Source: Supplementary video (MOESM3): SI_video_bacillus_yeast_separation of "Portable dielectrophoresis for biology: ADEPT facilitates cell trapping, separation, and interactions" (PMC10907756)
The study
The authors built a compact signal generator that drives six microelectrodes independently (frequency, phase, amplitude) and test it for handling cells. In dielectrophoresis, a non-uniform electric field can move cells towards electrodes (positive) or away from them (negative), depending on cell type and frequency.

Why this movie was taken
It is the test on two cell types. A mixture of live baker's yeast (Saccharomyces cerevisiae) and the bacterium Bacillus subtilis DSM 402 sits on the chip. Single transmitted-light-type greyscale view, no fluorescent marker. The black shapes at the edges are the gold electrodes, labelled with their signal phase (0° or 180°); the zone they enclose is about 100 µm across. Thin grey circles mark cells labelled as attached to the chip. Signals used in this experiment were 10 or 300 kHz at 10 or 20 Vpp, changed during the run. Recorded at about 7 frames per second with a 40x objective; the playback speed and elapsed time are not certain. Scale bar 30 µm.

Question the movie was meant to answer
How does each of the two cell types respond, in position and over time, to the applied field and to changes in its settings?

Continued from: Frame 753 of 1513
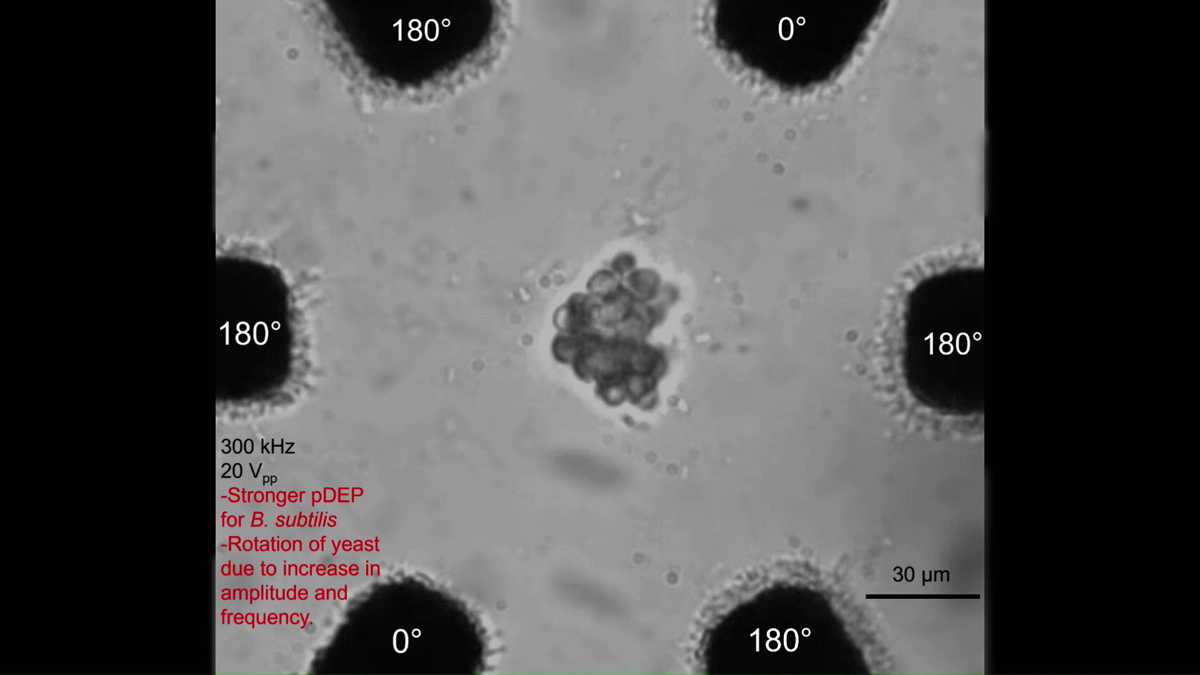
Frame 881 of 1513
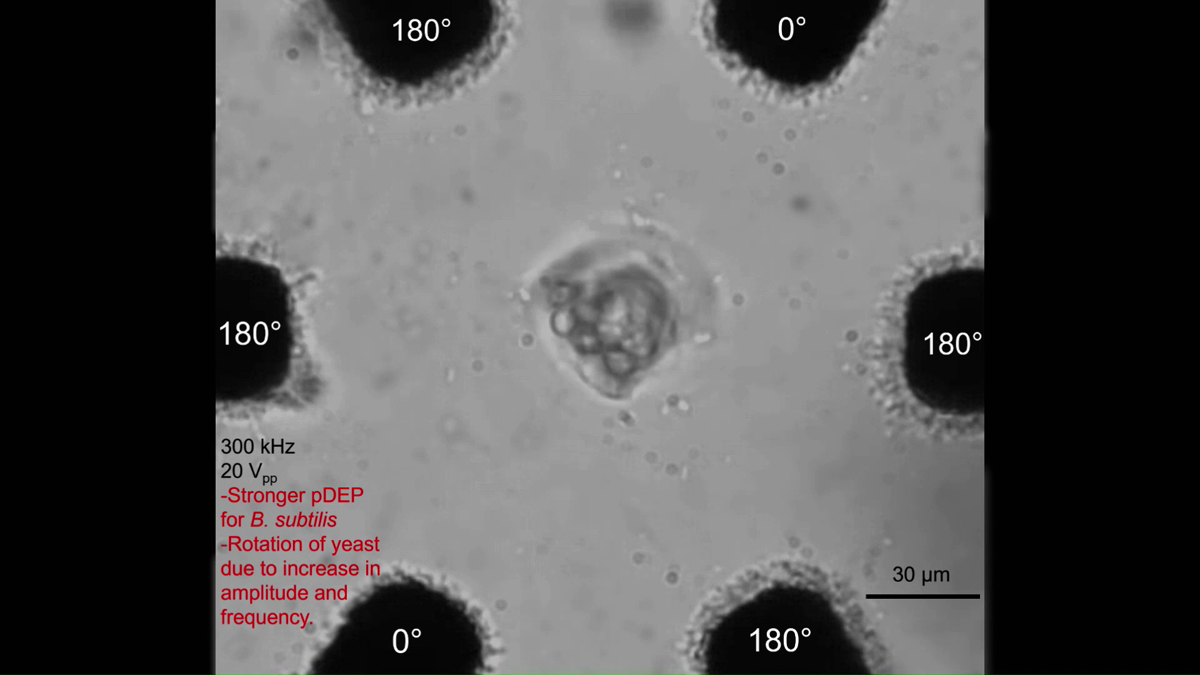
The yeasts begin to swirl only at the end of this interval, abruptly and long after the label changed. For about 125 frames under the 300 kHz, 20 Vpp label the cluster behaved as before: it stayed central, a blurred yeast off its right flank was taken in, and cells changed places gradually. Then, within three frames at about frame 875, outer cells smeared into curved streaks around the centre and a broad halo of arcs appeared. Stuck bodies nearby stayed sharp, so the focus did not change; cells are being driven round the trap fast enough to blur, some probably lifted. The stronger signal, or at least its voltage step, therefore probably took effect now, with the label running ahead. The earlier persistence does not show that yeasts stay repelled at 300 kHz, but the cells are still held at the centre as the swirl starts. A few yeasts on the lower left remain resolvable, so the inner or lower cells move less.

The faint rods continued past the cluster's upper flank toward the upper-right electrode and faded before reaching it, probably *Bacillus* leaving the centre. The fringes thickened only slightly, though blurred material has reached the left electrode's lower corner.

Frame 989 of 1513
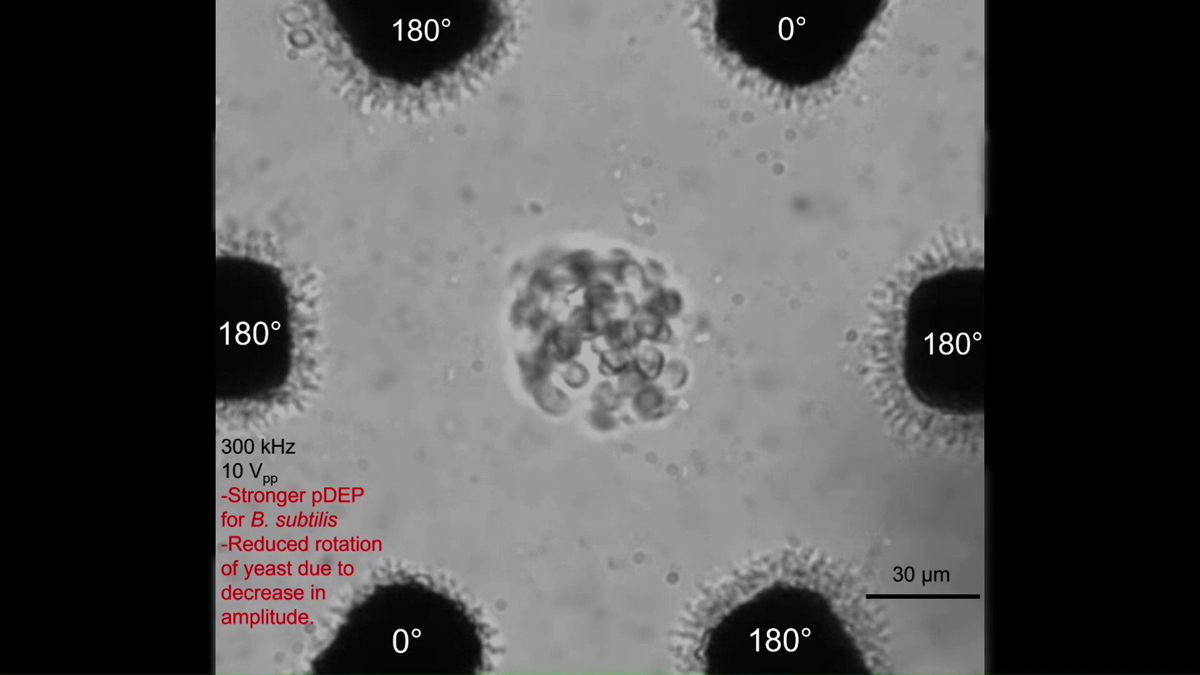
The yeasts swirl while trapped, then slow down when the voltage is halved. At 300 kHz, 20 Vpp, outer cells smeared into arcs around the centre while several inner ones stayed readable, as expected if the group circles as a whole, with speed rising outward.

At 10 Vpp, same frequency, the yeasts became resolvable within three frames, near frame 949, in a broader, looser group with gaps. They still circle counterclockwise, the rim by about 3° per frame (near 20°/s nominally) and the inner cells more slowly, and they remain central, so repulsion persists. Voltage therefore controls the rate of swirling. Electrical torque and trapping scale with voltage squared, electrothermal flow more steeply; both could contribute, since simple 0°/180° phases do not ideally give a rotating field. The extra width reflects unstacking, new arrivals or both.

The electrode fringes lengthen quickly once the swirl has begun, on the right electrode from about 9.5 to nearly 12 µm, and form clear radial bristles while stuck cells keep their focus. Halving the voltage does not shorten them. This strengthens the case for field-aligned *Bacillus* collecting at 300 kHz. Two yeast-like bodies outside the upper-left electrode escape the central trap.

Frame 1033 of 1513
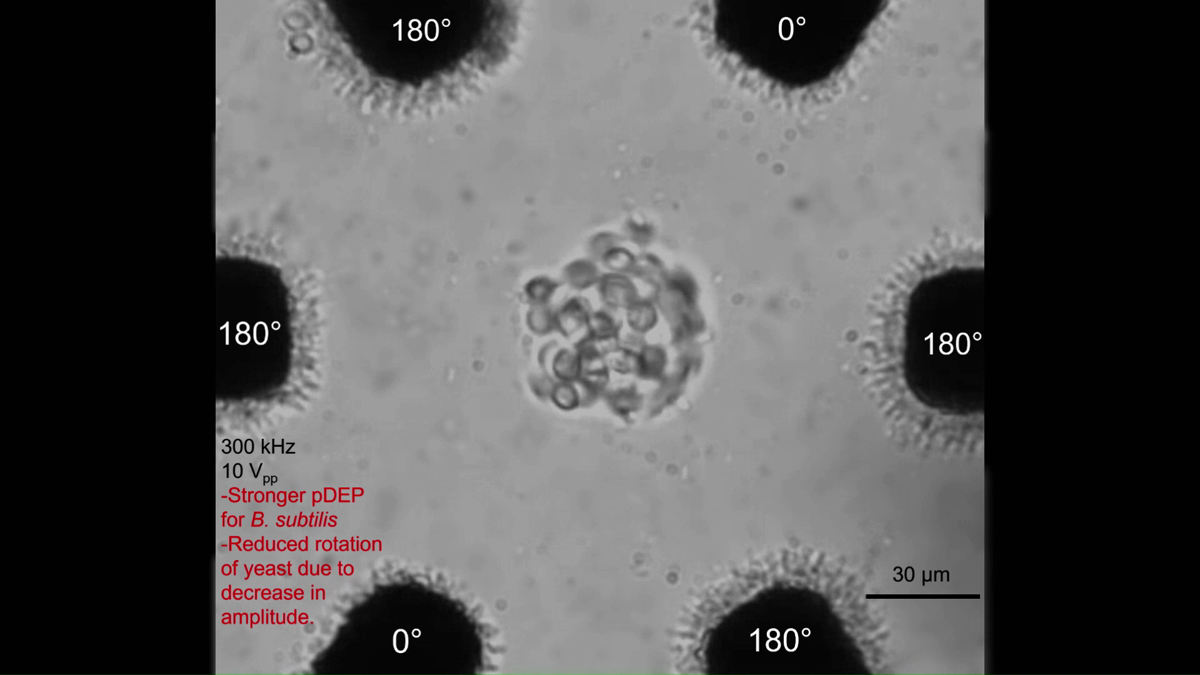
The yeasts are still circulating as a trapped group, so halving the voltage slowed the swirl without stopping it. A blurred sector of the rim travels from the left, under the cluster and up its right flank, while sharper cells cross the top toward the left. This is between a third and half of a counterclockwise turn, with the rim turning about one and a half times as fast as the inner ring. A central yeast barely shifts and neighbours trade places, so the cluster behaves as a loose vortex, not a bonded clump. The blurred sector is probably a layer of higher yeasts.

The shared direction favours a common torque or flow over unrelated individual movements, and it is the same sense in which the lone yeast spun earlier at 10 kHz; spin of single cells inside the cluster cannot be resolved. The faster rim suits circulating flow or cells driven round from outside. The ideal electrode phases favour neither direction, so a small phase imbalance or uneven electrothermal flow may set it. Repulsion still outweighs any outward throw.

Blurred dark material gathers on the upper-left electrode's inner flank, perhaps a high clump or arriving *Bacillus*; its cells cannot be identified. The other fringes look unchanged.

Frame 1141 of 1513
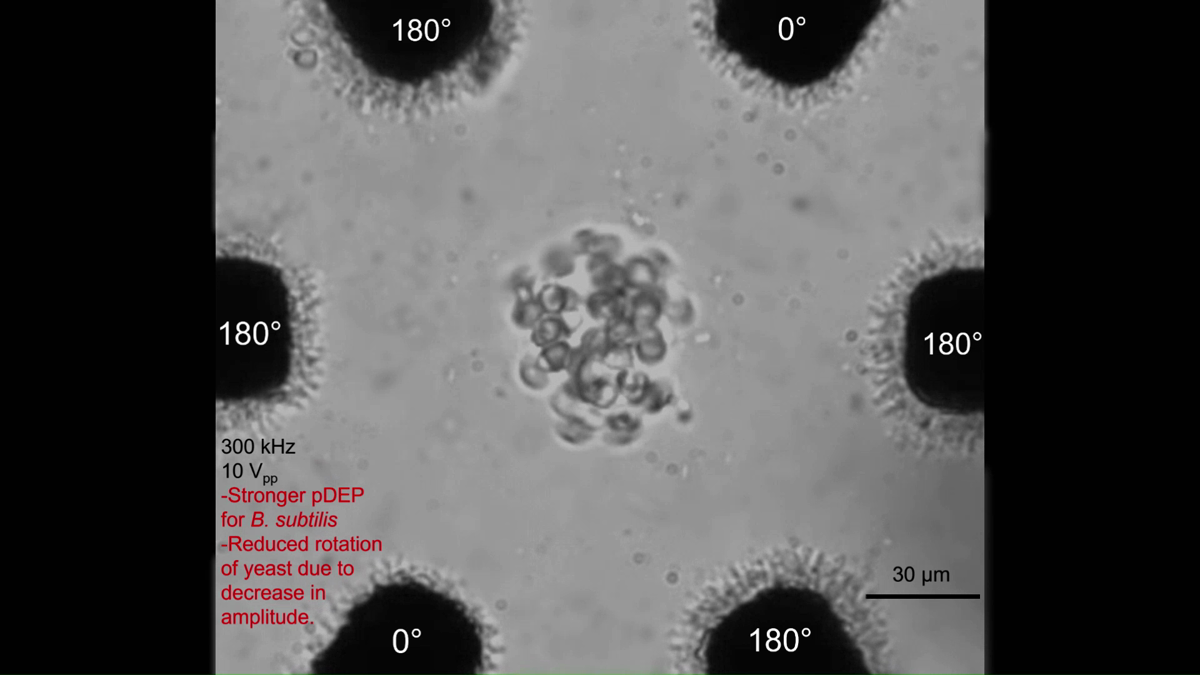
The trapped yeasts are still being driven around the field minimum. The blurred sector travels from the right flank over the top, down the left side, beneath the cluster and back up the right, nearly a full counterclockwise circuit at the rim in this interval; with the earlier part, the rim has made about one and a quarter turns and the inner cells rather less than one. The swirl also slows gradually, most clearly in the inner cells. Water drag stops cells of this size almost instantly, so this cannot be momentum left over from 20 Vpp: torque or flow must still act at 10 Vpp. Neighbours keep changing around the circuit, again showing a loose assembly. At the end, the round group opens into a taller, gapped shape, perhaps because cells slide off the pile or the upper layer circulates separately. No yeast visibly escapes outward. Small bodies just outside the cluster, perhaps free *Bacillus*, are mostly carried round with it rather than outward, so water there is circulating too.

At the upper-left electrode, the blurred material on the inner flank shrinks to a smaller patch while the fringe around it becomes clearer. Its retention there suggests attraction, compatible with *Bacillus* joining the bristles, though settling debris is also possible. The other fringes look unchanged, so stronger *Bacillus* attraction remains the authors' reading.

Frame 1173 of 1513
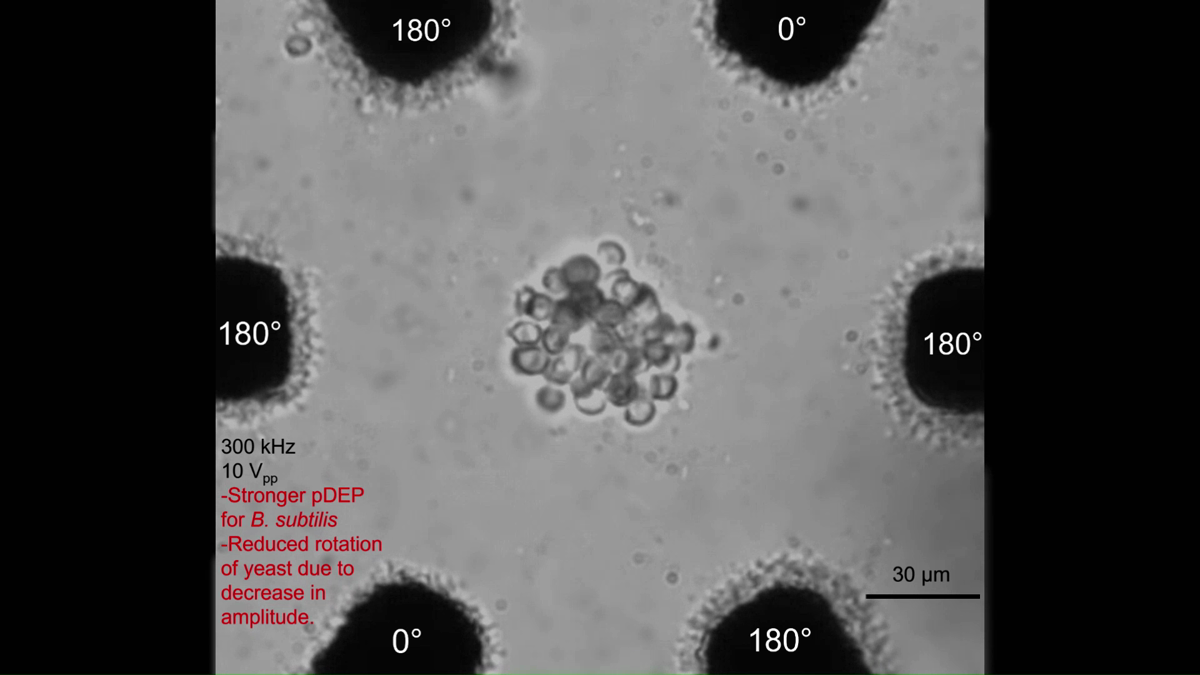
The drive on the yeasts has abruptly collapsed. At first they kept circulating counterclockwise, with the blurred upper layer crossing the top toward the left. Then, within about five frames near frame 1158, the swirl stopped, the smeared rim cells resolved into crisp ovoid yeasts, and almost every cell then held its place. Since drag stops cells at once, the torque or flow must have all but vanished. The sharpening suggests that lifted cells sank onto the chip or their neighbours.

The electrodes changed at the same moment: the bristles became shorter and less radial, on the right electrode from about 12 to 10 µm, and the dark patch came loose from the upper-left electrode and drifted slightly inward. Loss of alignment and partial release fit *Bacillus* held by the field, strengthening that reading, though single rods remain unresolved. Adhesion of the yeasts alone would not explain both changes.

The label still reads 300 kHz, 10 Vpp, but earlier labels did not coincide with the cells' responses, so the signal may have changed before its caption. A switch-off and a change to a setting with little torque would look alike so far. Most of the fringe remains, which favours a weaker pull over none, although adhesion could also keep rods there. The yeasts' staying together does not by itself demonstrate trapping, because settled yeasts diffuse slowly.

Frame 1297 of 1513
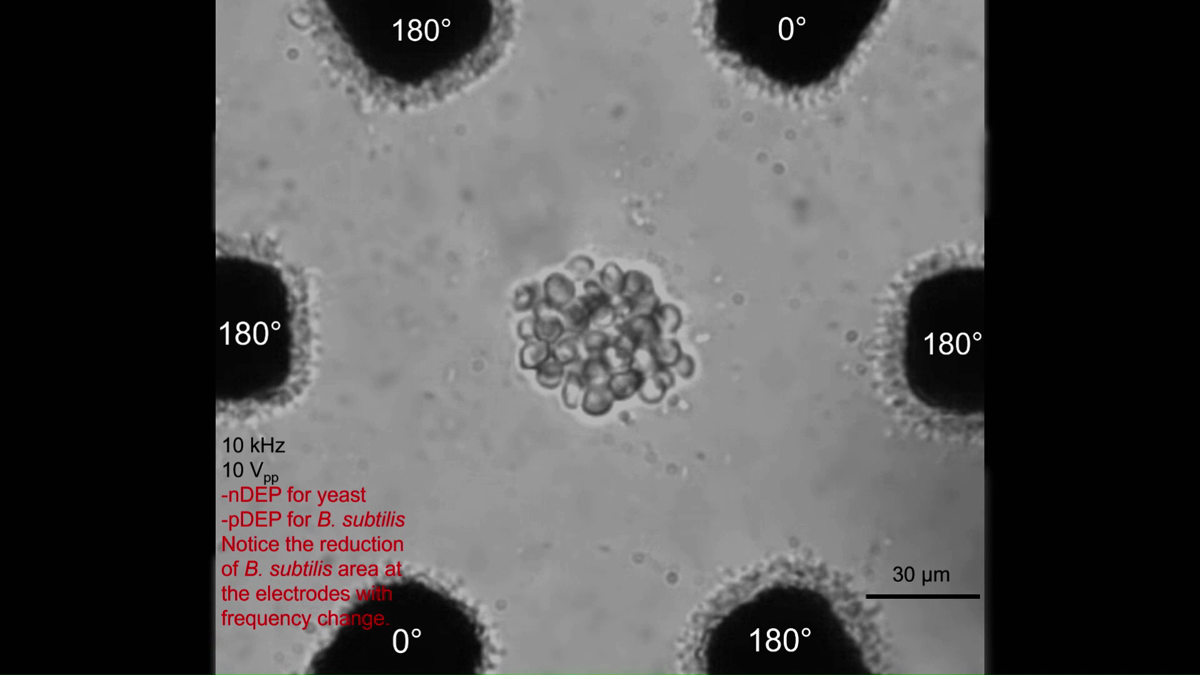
The yeasts are still held in the field minimum, now almost without swirl, and they are repacking slowly. Cells around the rim kept their neighbours, while the blurred yeast at the lower left drew in, central gaps filled and the dark overlaps thinned as stacked cells slid into a rounder, more even layer about a tenth smaller in area. Such inward closing suggests active weak-field trapping, though settling off the pile contributes.

The label now says 10 kHz, 10 Vpp; it changed about 45 frames after the swirl stopped, so the stop was more probably the frequency change, labelled late. In other work, a cell's rotation speed follows the out-of-phase part of its polarisation and so depends on frequency (PMC6771916), so torque can fade while repulsion remains; frequency-dependent flow could fade too.

While the yeasts close in, small dark bodies stream outward all round the cluster, at a few micrometres per second nominally; those moving out far outnumber those moving in. One elongated body about 4 µm long crosses to the right electrode and merges with its fringe. These are the best candidates for free *Bacillus* leaving the centre. Many also head into the gaps between electrodes, so outward flow probably contributes as well as attraction. The authors report a smaller *Bacillus* area at the electrodes: the loosened dark patch left early, but the shortened fringes then changed little. Weaker attraction, perhaps partly from voltage lost to electrode double layers, fits rods relaxing without full release.

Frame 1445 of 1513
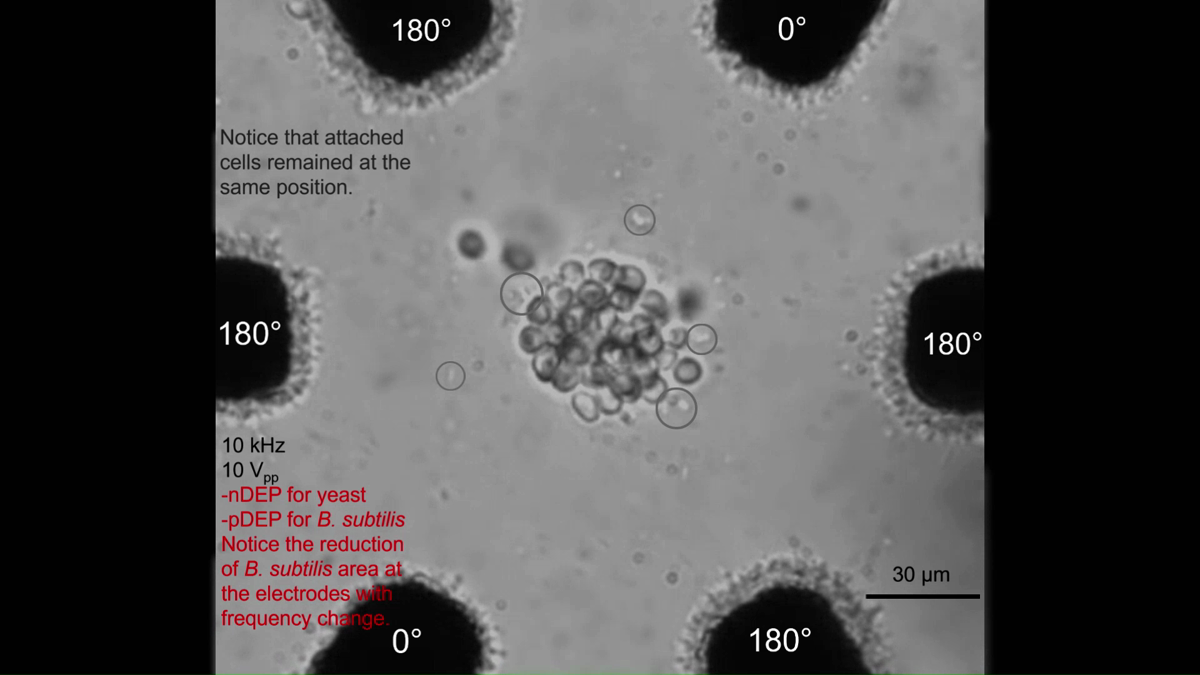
The trap is recruiting yeast again at 10 kHz, and the new arrivals show how its grip depends on height. Two blurred yeasts appeared above the cluster's upper-left edge and sharpened as they sank. The first drifted outward, slowed and then turned back, while the second also moved out a little before closing on the group. Outward flow probably dominates higher up, with negative dielectrophoresis winning nearer the chip, although recirculating flow could give a similar path. Small dark bodies, probably including free *Bacillus*, keep streaming outward around the whole cluster and few come in, some into the gaps between electrodes, which supports an outward flow that small cells follow and low yeasts resist. Either way, the yeast's reversal argues against simple settling and shows that the field is on. Another yeast joined the right flank, and a further one came down at the upper right.

Yeasts on the upper-left rim shifted inward, uncovering small stuck bodies there. The circled cells kept their places, so adhesion outweighs the field force on them. The branched body above looks reduced, perhaps because a loosely held rod left. The electrode fringes barely changed, giving no sign of further *Bacillus* release.

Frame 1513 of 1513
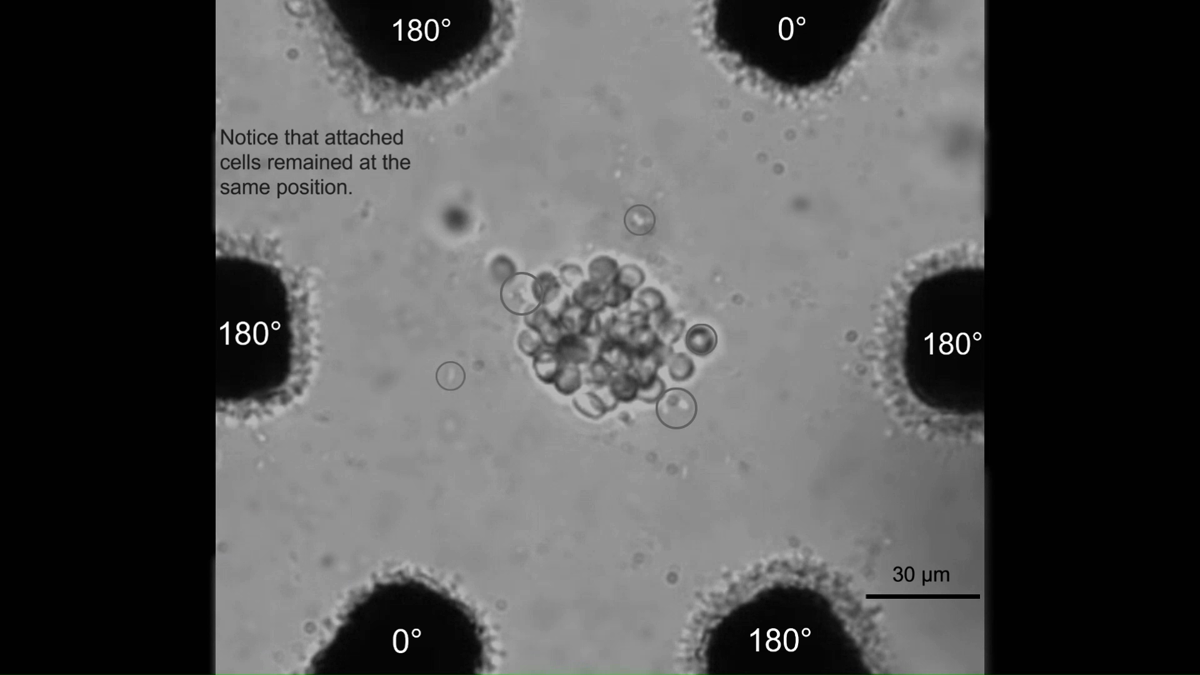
The 10 kHz trap is still drawing yeasts inward near the chip, and a repeated path strengthens the height-dependent explanation. At the upper left, the leading yeast joined the cluster's edge and the next crept steadily inward. Meanwhile a third, at first only a faint blur, sharpened and drifted outward past it. Opposite motion side by side suggests outward flow higher up and negative dielectrophoresis lower down, though recirculation remains possible. The blurred yeast at the right flank came down over a circled cell, sharpened and stopped, perhaps resting on it or its neighbours. It is not the attached cell; the other circled cells kept their places.

A small dark body slipped out from the right flank toward the right electrode, then disappeared before reaching it. It is one of many small bodies still moving outward on all sides, with very few moving in. They are probably largely free *Bacillus*, though debris carried by flow would look the same. The electrode fringes barely changed.

The setting label vanished late, yet the cells' motion did not change abruptly, giving no sign of switch-off. Central trapping of yeast is therefore well supported. *Bacillus* clearly tends to leave the centre if these bodies are rods, but whether attraction or outward flow carries them cannot be told from this view.

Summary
The field sorts cells by how their envelopes polarise. Yeast membranes probably block current, leaving the cells less polarisable than the medium and pushing them to weak field at the centre. *Bacillus*, with its charged, conductive wall, should be drawn to the electrodes. At a nominal 7 frames per second, free yeasts streaked inward by frame 17 (about 2 s) and formed a compact cluster by frame 93 (13 s). Capture at 10 kHz, 10 Vpp then enlarged and stacked it until about frame 753 (108 s), while the group turned slowly and one lone yeast spun in place. The label changed to 300 kHz, 20 Vpp at about frame 750, but cells responded only near frame 875 (125 s), when the yeasts began to swirl and the electrode fringes began lengthening into radial bristles. Halving the voltage near frame 949 slowed the swirl to about 3° per frame at the rim, always counterclockwise, without shortening the bristles. Near frame 1158 (165 s) the swirl stopped and the bristles shortened together, probably on return to 10 kHz, labelled about 45 frames later. The yeasts then repacked and recruited more cells until frame 1513 (216 s), while small dark bodies streamed outward and the fringes stayed shorter than at 300 kHz but fuller than at the start.

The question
The movie answers this partly. For yeast the answer is clear: free cells near the chip move inward within seconds and stay central at every setting (frames 17–93, 753, 1141, 1513). Frequency and voltage rose together, so their first effects cannot be separated, but 10 Vpp was used at both frequencies: the swirl is fast at 300 kHz and only a few tenths of a degree per frame or less at 10 kHz. At 300 kHz, lower voltage slows it. For *Bacillus* the answer is more indirect. The right electrode's fringe thickens from about 6.5 to 9.5 µm before frame 875, reaches 12 µm at 300 kHz and drops to 9.5–10 µm afterwards, fitting attraction that strengthens with frequency. Thin rods leave the centre near frames 55 and 745–765, and after frame 1173 outward-moving small bodies far outnumber inward ones; one merges with the right fringe near frame 1285. Outward flow may help carry them. Circled cells stayed put, showing that adhesion overrides the field. Labels and responses are offset by up to about 125 frames, so timing should be read from the cells.

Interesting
1. The yeasts circulate in one direction, although ideal 0°/180° phases favour neither, and a lone yeast spun the same way at 10 kHz, 10 Vpp, about seven turns in frames 481–669. Rotation is therefore not special to the 300 kHz, 20 Vpp setting, which mainly makes it fast. A phase imbalance producing electrical torque, or electrothermal flow, proposed for human cells spinning in non-rotating fields (PMC3988152), could drive it. The rotation is clear, its cause uncertain. Swapping phases, varying medium conductivity and adding tracer beads would separate them.

2. Capture seems to depend on height: near frames 1318–1513, higher yeasts drift outward while lower ones move inward, and one reverses as it sinks. Small bodies move outward at the same time, also into the gaps between electrodes. Outward flow above and repulsion-driven trapping below could explain it. I am moderately sure. Three-dimensional tracking of yeasts, rods and passive tracers would test this, and would show how much of the bacteria's exit is flow rather than attraction.

3. The bristles lengthen when the 300 kHz signal takes hold, survive the halving of voltage, and shorten abruptly at the late change but largely persist. *Bacillus* may form field-aligned chains, whose loss of alignment is quick while wall contact or weaker attraction keeps rods in place. I am fairly sure of the shortening, less sure that the bristles are rods. Fluorescent *Bacillus*, compared with wall-altered cells and a true field-off step, would distinguish adhesion from attraction.

